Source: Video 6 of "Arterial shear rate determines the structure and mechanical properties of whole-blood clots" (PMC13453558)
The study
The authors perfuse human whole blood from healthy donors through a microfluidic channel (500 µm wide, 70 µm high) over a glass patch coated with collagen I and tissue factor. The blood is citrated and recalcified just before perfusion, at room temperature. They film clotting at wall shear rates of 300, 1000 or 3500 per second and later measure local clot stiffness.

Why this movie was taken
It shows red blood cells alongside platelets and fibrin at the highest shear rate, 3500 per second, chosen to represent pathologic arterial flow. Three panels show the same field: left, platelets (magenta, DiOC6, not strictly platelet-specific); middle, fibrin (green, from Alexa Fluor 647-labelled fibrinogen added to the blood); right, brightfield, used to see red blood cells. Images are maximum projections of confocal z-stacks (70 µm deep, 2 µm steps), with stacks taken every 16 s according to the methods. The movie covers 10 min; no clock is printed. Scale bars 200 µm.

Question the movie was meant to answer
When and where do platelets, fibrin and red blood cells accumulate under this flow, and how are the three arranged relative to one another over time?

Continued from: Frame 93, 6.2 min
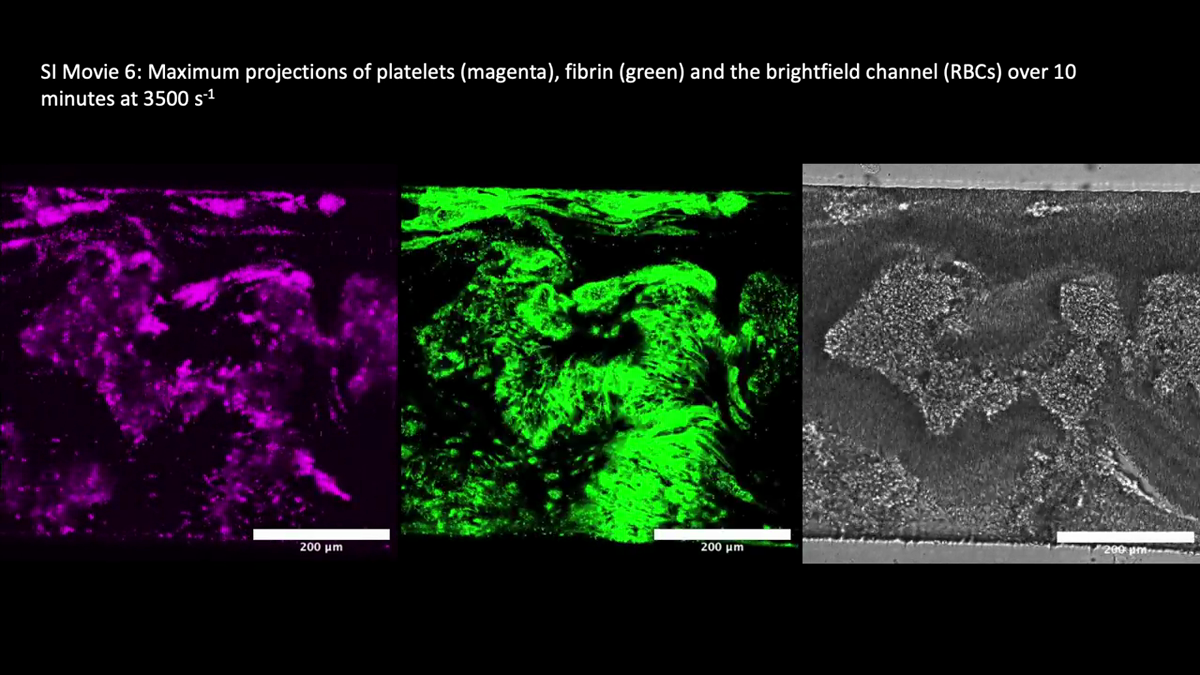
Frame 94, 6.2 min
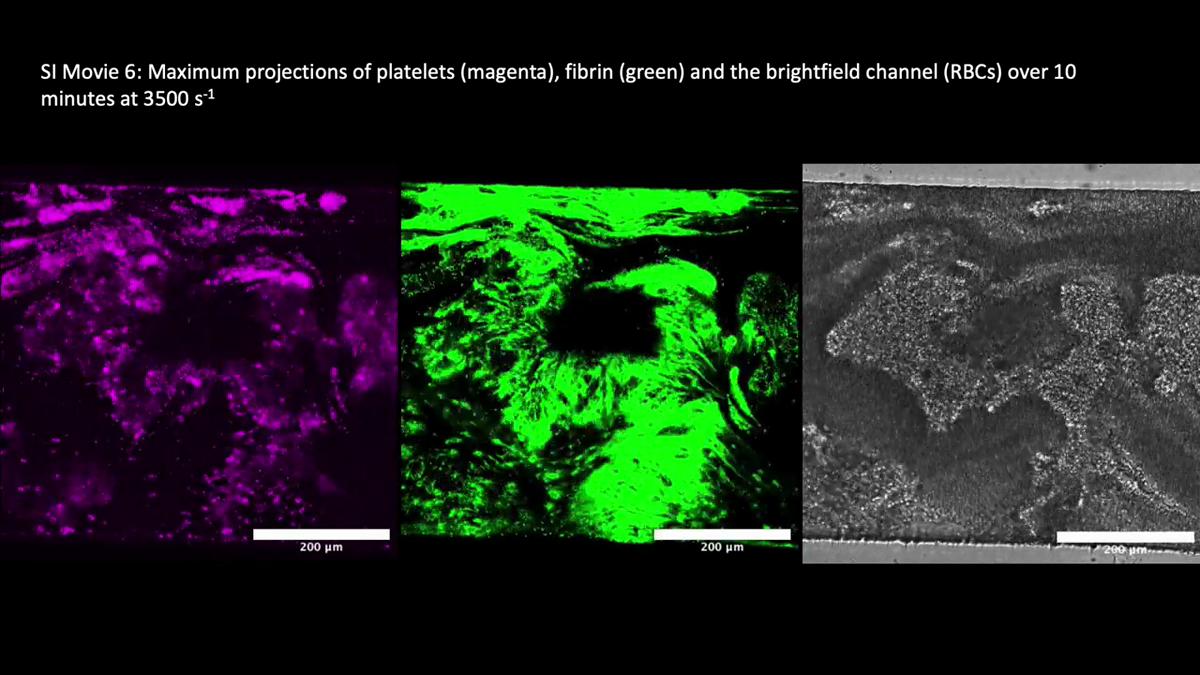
Fibrin consolidates across the clot in one abrupt step, while red cells in the sheltered pocket stop showing motion. Fibrin becomes nearly continuous along the opposite wall and at the base of the branching band, and now reaches into the horseshoe's blunt outer end as streaks among the earlier puncta. Coarse brightfield outlines barely move, so thrombin is probably filling in existing masses. The farther mass still lags.

The compact platelet streak off the fibrin front disappears and its brightfield strand loses its sharp outline, which suggests it embolised or broke up. The platelet-fibrin clumps bordering the pocket also vanish from both labels, leaving a dark area with strikingly straight edges. Bleaching could leave that shape but would not alter brightfield, where the clumps' coarse texture goes too, and one straight edge follows the long-standing border of the horseshoe's limb. Flow may have torn the clumps away. Alternatively, red cells packing into the pocket may hide them: brightfield there darkens by about a third and loses the smear of moving cells, which fits blood stalling without visible fibrin.

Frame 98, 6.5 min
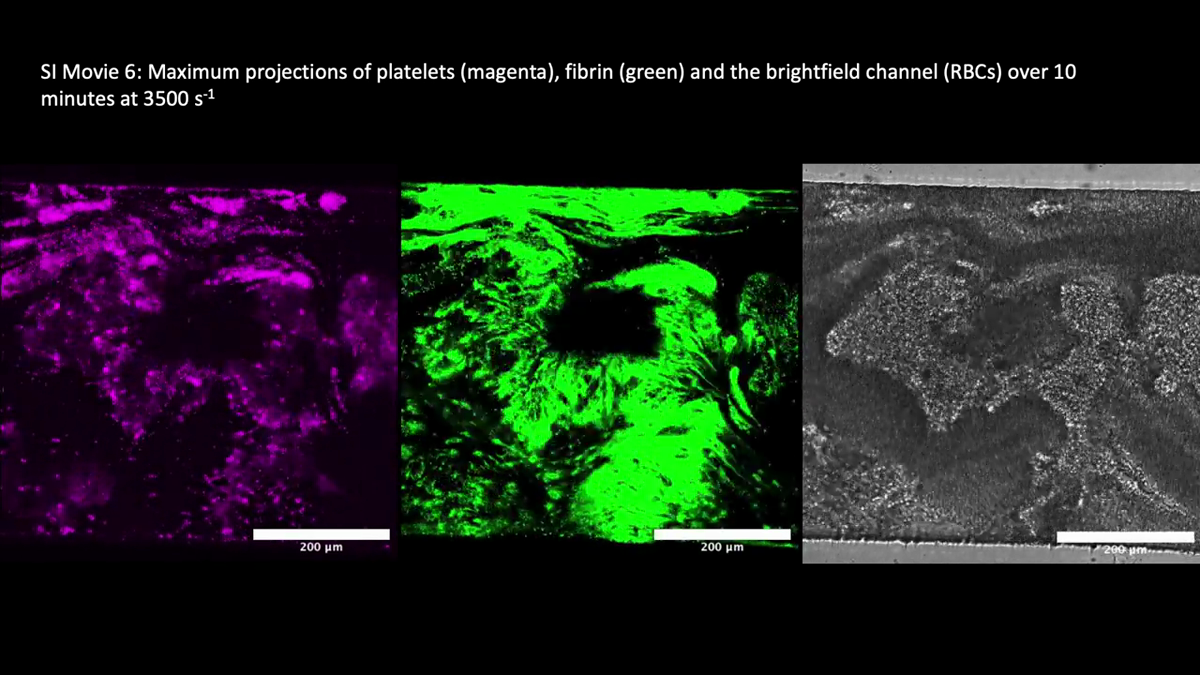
The clot shows no visible change: platelet clumps, fibrin sheets and coarse brightfield masses all keep their outlines. The red-cell texture also repeats in the open lanes, so this is most likely the same stack still on screen. It cannot show that fibrin formation has levelled off, or that the clot has resisted further flow after losing platelet-rich edges.

The held image does show that fibrin and coarse texture are only partly matched. The dense fibrin at the base of the branching band spreads past the coarse strands into areas where brightfield still shows an even red-cell suspension. Red cells over this fibrin are smeared by motion as much as cells where fibrin is absent, so fibrin there is probably a thin layer on a channel surface with blood passing over it, rather than a mesh holding red cells. Conversely, the farther mass is strongly coarse but has little fibrin, so coarse texture is not a reliable marker of fibrin-trapped red cells.

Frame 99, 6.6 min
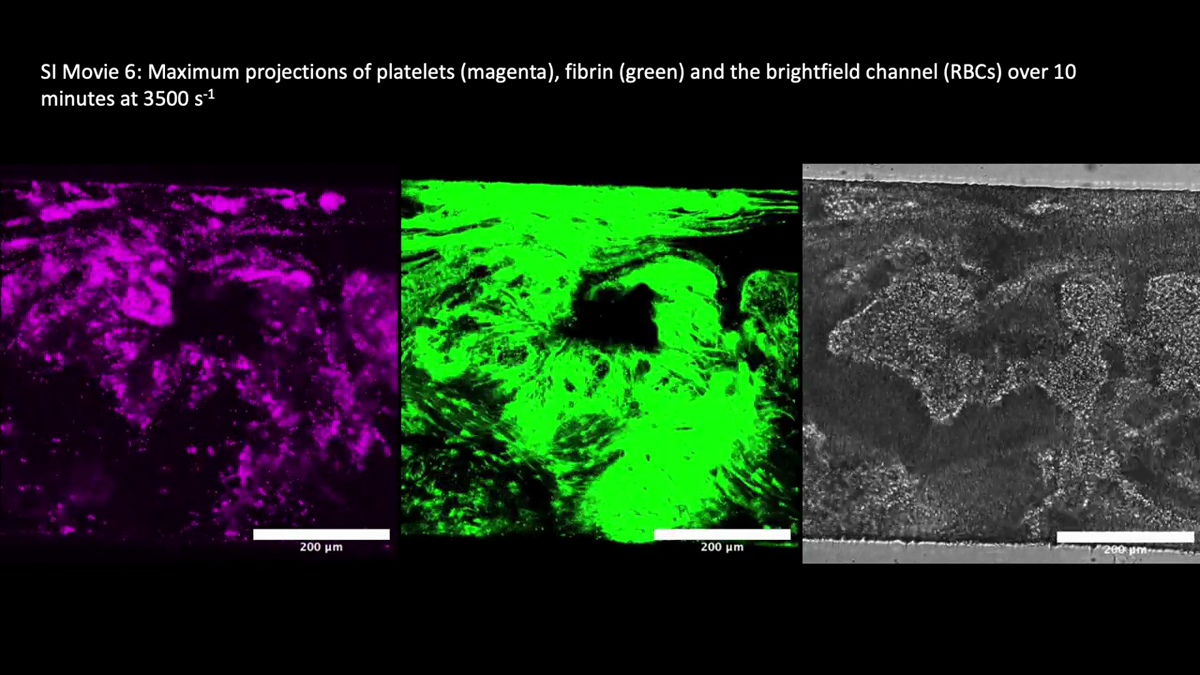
Fibrin now bridges the separate deposits, and the clot itself extends into the lane beyond the base of the branching band. In a single step fibrin becomes almost continuous through the horseshoe, including the blunt outer end that had lagged, and bridges to the fibrin on the opposite wall. Most coarse brightfield outlines hold, so there fibrin is filling and linking existing masses. Beyond the base, however, platelets, fibrin and coarse texture all arrive together where blood had been flowing, and the red-cell grains lose the smear of motion, so that lane is closing. Thrombin now probably outpaces washout even at exposed edges. The farther mass gains a fibrin rim around a punctate core, and strands arc along the crest, as if fibrin assembles where flow delivers fibrinogen.

Platelet signal brightens across the horseshoe and farther mass, so the earlier dimming was not simply permanent loss. A compact platelet clump with fibrin reappears at the pocket corner, through regrowth or because hidden signal returned. The pocket's dark area shrinks but stays straight-edged, so absence of fibrin there remains uncertain. Below the horseshoe's limb that joins the branching band, fibrin instead overlies red cells still smeared by motion, so it has not trapped the blood there.

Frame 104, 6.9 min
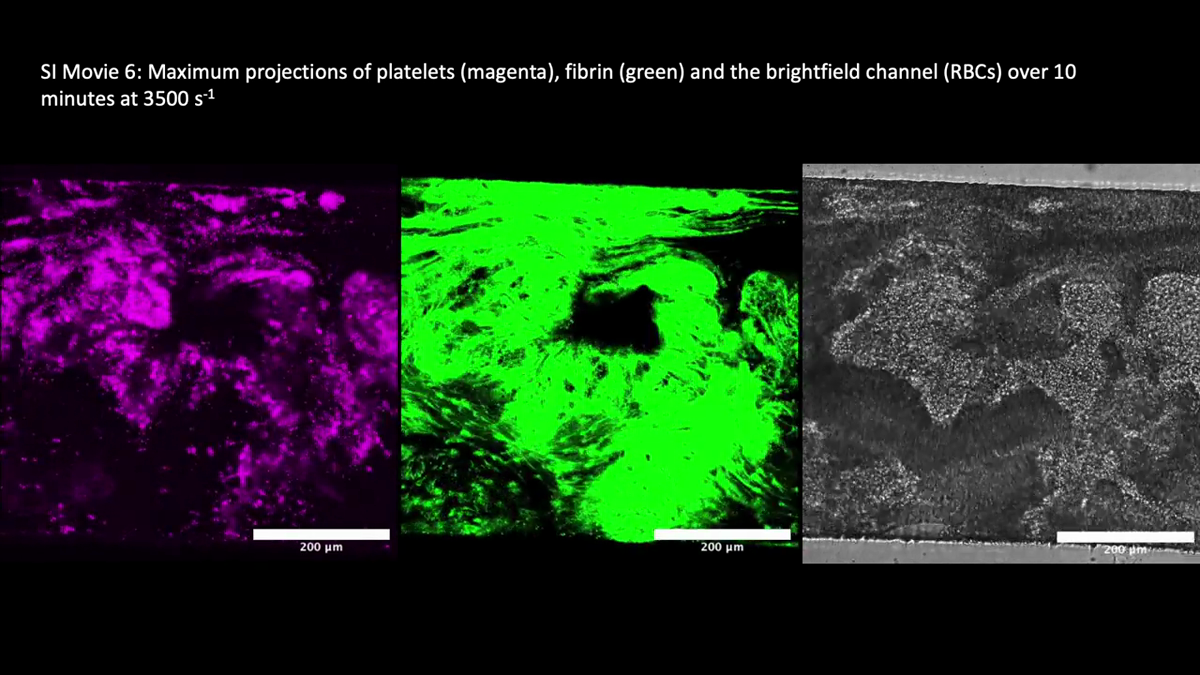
The clot is consolidating: fibrin fills gaps inside the existing platelet scaffold far more than it extends the clot's borders. In one step, the horseshoe's blunt outer end goes from streaks and puncta to nearly continuous fibrin, and the slits between its fibrin bundles shrink. Coarse brightfield outlines hardly move. Thrombin retained in these masses is probably still converting fibrinogen carried in by residual seepage. The farther mass also gains fibrin inside its rim, though dark gaps remain, so it still lags.

Platelet signal strengthens at the pocket corner, where a hollow-looking clump becomes solid, and around the blunt end. New platelets may be adding to exposed surfaces, but better dye uptake or a change in clump shape would look similar.

The pocket stays dark. Fibrin remains stranded in the open lane beside the horseshoe, where brightfield still shows an even red-cell suspension; blood probably still passes there, diluting thrombin. Elsewhere the fibrin display is saturated, so further thickening would be hidden.

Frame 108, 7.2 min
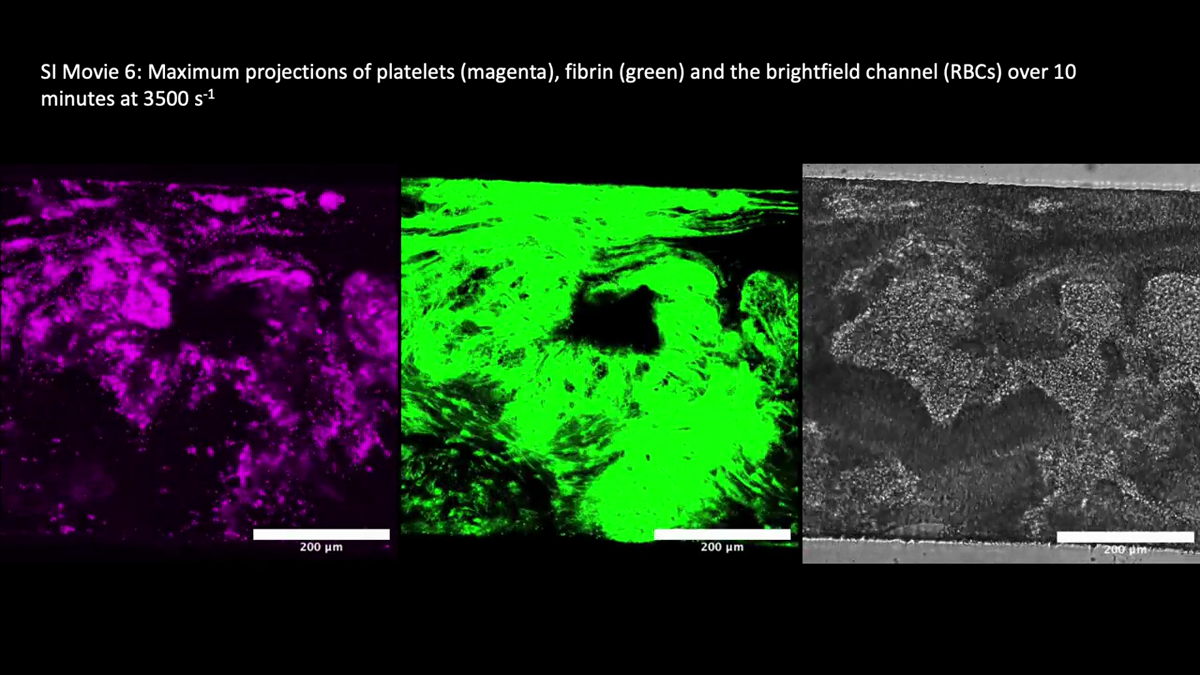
The clot shows no visible change: platelet clumps, fibrin sheets and coarse brightfield masses all keep the same outlines. The red-cell texture also repeats in the open lanes, so this is most likely the same stack still on screen. It cannot show that fibrin formation has levelled off or that the clot has resisted more flow.

The held image does show that fibrin and red-cell movement do not map simply onto each other. In the lane below the horseshoe, next to the older wall-side mass, red cells are still strongly smeared by motion although fibrin strands overlie much of it, so blood is probably passing over or between them. The lane between the horseshoe's crest and the strands on the opposite wall has few platelets and little fibrin at its open end, yet its red cells have lost that smear and probably move slowly or not at all. Rapid washout therefore does not explain its lack of fibrin; poor supply of clotting factors, or signal hidden by crowded cells, may. The same choice applies to the enclosed pocket.

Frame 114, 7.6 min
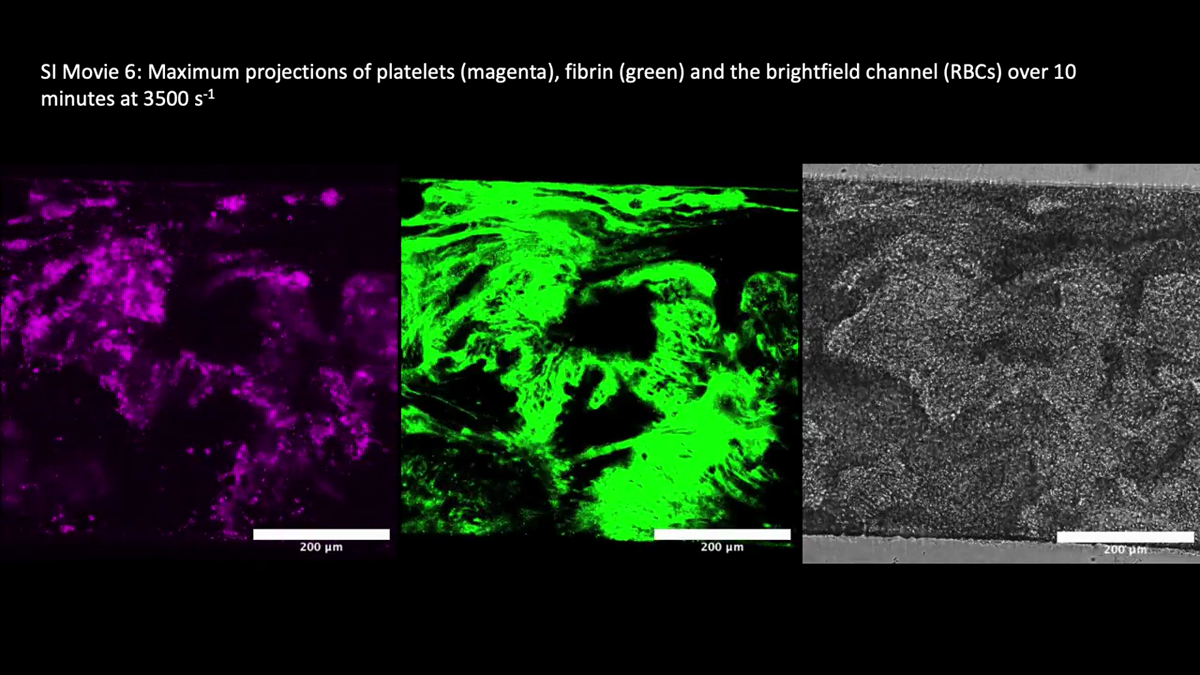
Red cells come to rest across almost the whole field, and the clot's even fibrin cover breaks up. Fibrin label first disappears beside the near side wall. A much larger step then opens sharp-edged gaps between the horseshoe and that wall and widens the lane toward the opposite wall, leaving fibrin mostly on the platelet scaffold and in strands. Dense fibrin persists at the base of the branching band.

Coarse brightfield texture, already in the lane beyond the base, now also crosses the last lane with moving blood, between the horseshoe and the older wall-side mass. Its grains lose the smear of motion, so cells there have stopped or nearly stopped. Occlusion by the clot would do this, but nothing here excludes slowed or halted perfusion. Places with few platelets and little fibrin are included, so coarse texture marks still cells, not necessarily fibrin-bound ones.

Flow may have torn off fibrin spanning the lanes before it stopped. Alternatively, packed red cells may hide fibrin deeper in the stack, which would fit the platelet dimming too. Lysis seems unlikely this quickly. The platelet pattern mostly holds, so the scaffold remains anchored.

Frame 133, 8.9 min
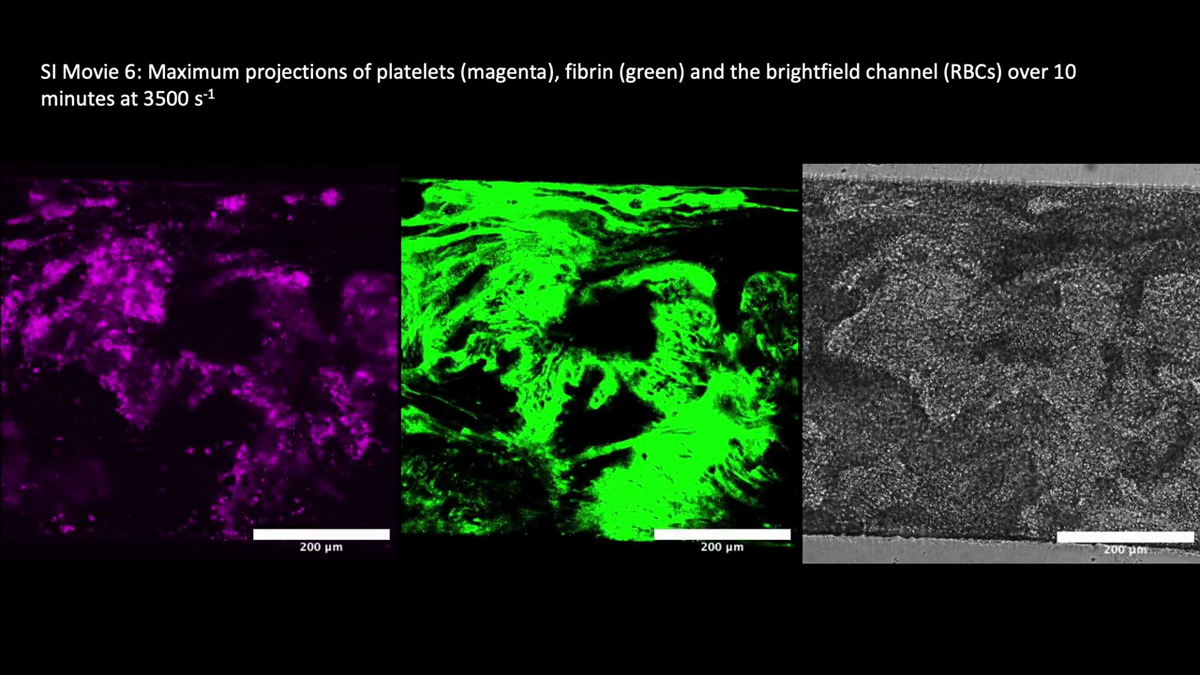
The clot shows no visible change: platelets, fibrin and red-cell texture all repeat in detail for over a minute. This is most likely the final stack held on screen. The stack itself shows sharp red-cell grains without motion smear nearly everywhere, so blood was still or almost still when it was taken; the repetition afterwards cannot show how long that lasted or whether the clot was stable.

The held image still shows the late arrangement. Platelets form a branching scaffold, and fibrin coats it and extends beyond it as strands along the opposite wall and as a dense sheet at the base of the branching band, where platelets are sparse. Thrombin generation probably began on platelets, but fibrin outgrew them. Still red cells fill both fibrin-rich and fibrin-poor areas, so they are retained in the field, but whether fibrin holds them is not established. The pocket's straight border also cuts sharply through the platelet signal; it partly follows the edge of the horseshoe's limb in brightfield, so a real boundary, hidden signal and bleaching all remain possible.

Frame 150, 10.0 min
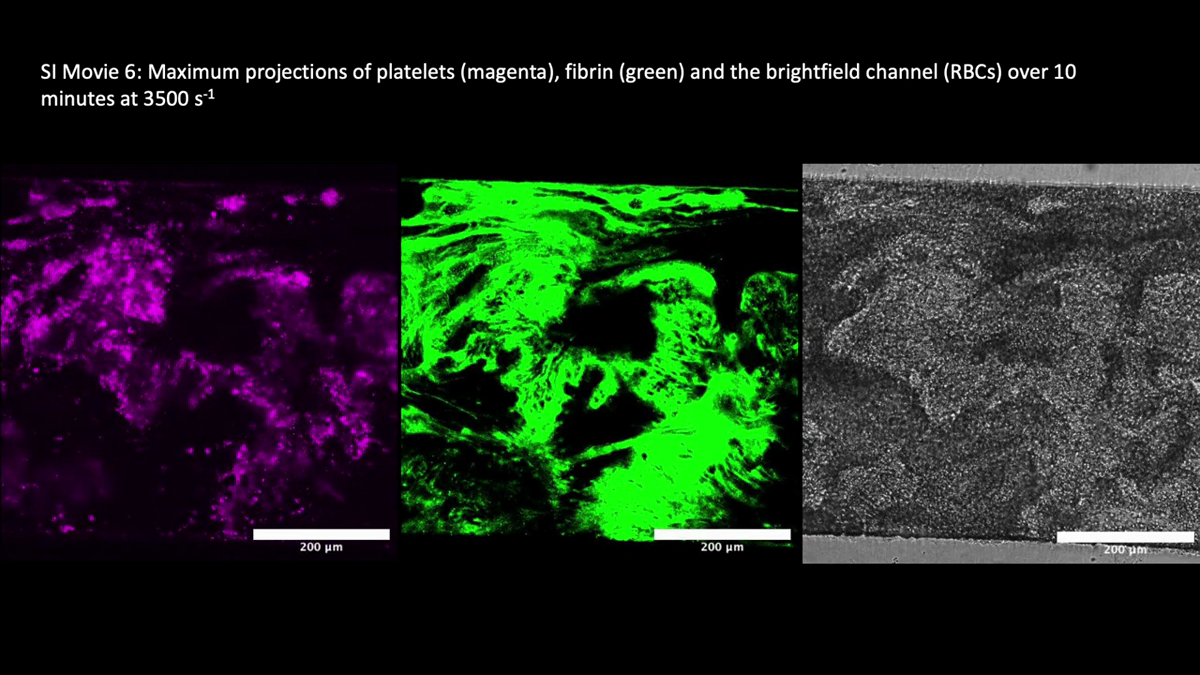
The clot shows no visible change to the end of the movie: platelets, fibrin and red-cell texture all repeat in detail, so this is most likely the last stack still held. It cannot show that the clot has matured, stopped growing or sealed the channel for good.

Over the whole movie, platelets came first, building wall-anchored masses that linked across the channel. Fibrinogen label stayed punctate on them, then became dense sheets, first along the walls and at the pocket corner, then through the older masses and last through the younger, more exposed ones. Where platelets settled earlier, fibrin generally followed earlier. That order fits thrombin made on procoagulant platelets having to outpace washout, although thrombin was not measured. Coarse texture appeared with the platelet masses, before dense fibrin. Red cells in the lanes lost their motion smear piecemeal, first in the pocket, then beyond the base of the branching band, and finally almost everywhere, so they came to rest as flow paths closed. Whether fibrin or platelets actually hold them remains open, and the held images give the order of events but not reliable rates.

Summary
Collagen and von Willebrand factor probably capture platelets at this shear, while tissue factor starts thrombin generation and thrombin turns fibrinogen into fibrin. The movie shows only seventeen distinct stacks, with the first and last held long, so times give order rather than reliable rates: sixteen intervals of 16 s would span about 4 min, while the titled 10 min would need about 37 s each. At 0.0 min, scattered platelets sit in an even, moving red-cell suspension, with only fibrinogen puncta. From about 3.0 min (third stack), platelets build dense masses along one side wall; by 4.6 min these have spread and fused into a horseshoe, with coarse brightfield texture but still punctate fibrinogen label. Sheets of probable fibrin appear by 5.4 min (ninth to tenth stacks), first along the walls and at a sheltered pocket corner. By 6.2 min fibrin fills much of the scaffold, and by 6.6–6.9 min it nearly covers and links the masses, probably because thrombin outpaces washout. Red cells meanwhile stop showing motion in one place after another, and by about 7.6 min (last stack) almost everywhere, as the fibrin cover opens into gaps. That image then repeats to 10.0 min, which shows nothing about later stability.

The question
The movie answers partly. It is clear on order and layout for platelets and fibrin: platelets accumulate first, as wall-anchored masses that join across the channel (3.0–4.6 min). Dense fibrin follows at 5.4–6.9 min, along the walls, inside and around that scaffold, and beyond it at the platelet-sparse base of the branching band; places with older platelets generally gain fibrin earlier. For red cells it shows movement better than trapping. Moving cells are smeared by the scan and still ones are sharp, so red cells seem to stall in the pocket at 6.2 min, beyond the base of the branching band at 6.6 min, and nearly everywhere at 7.6 min, while one lane under fibrin keeps moving until then. Coarse texture inside the platelet masses from 3.0 min could be platelets or held red cells, and stillness is not entrapment by fibrin. Projections hide depth order, held images prevent rates, and saturated fibrin hides thickening.

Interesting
First, dense fibrin at the base of the branching band lies where platelets are sparse, and at 6.2–6.5 min it reaches under red cells that still move (5.6–10.0 min). Thrombin may spread from procoagulant platelets or surface tissue factor, or platelet dye may have faded. Moderately sure. A thrombin-sensitive substrate, annexin V and a CD41 antibody would separate these.

Second, the horseshoe's pocket stays fibrin-poor while fibrin surrounds it, and at 6.2 min it darkens and its red cells lose their motion smear just as bordering platelet-fibrin clumps vanish (6.2–10.0 min). Clumps may have torn away, packed red cells may hide signal, or the area was bleached; the change in brightfield makes bleaching alone unlikely. Low confidence. Tracer beads, unprojected stacks and a rescan with a wider field would test it.

Third, fibrin cover opens as red cells come to rest across the field (about 7.6 min). Weak fibrin bridges may tear as narrowing lanes raise shear before flow stops, or packed red cells may hide fibrin. Quite sure of the coincidence, unsure of the cause, and unsure whether the clot or the pump stopped the blood. Labelled red cells, flow and pressure recording, and fixed-clot sections would distinguish them; a plasmin inhibitor would test lysis.

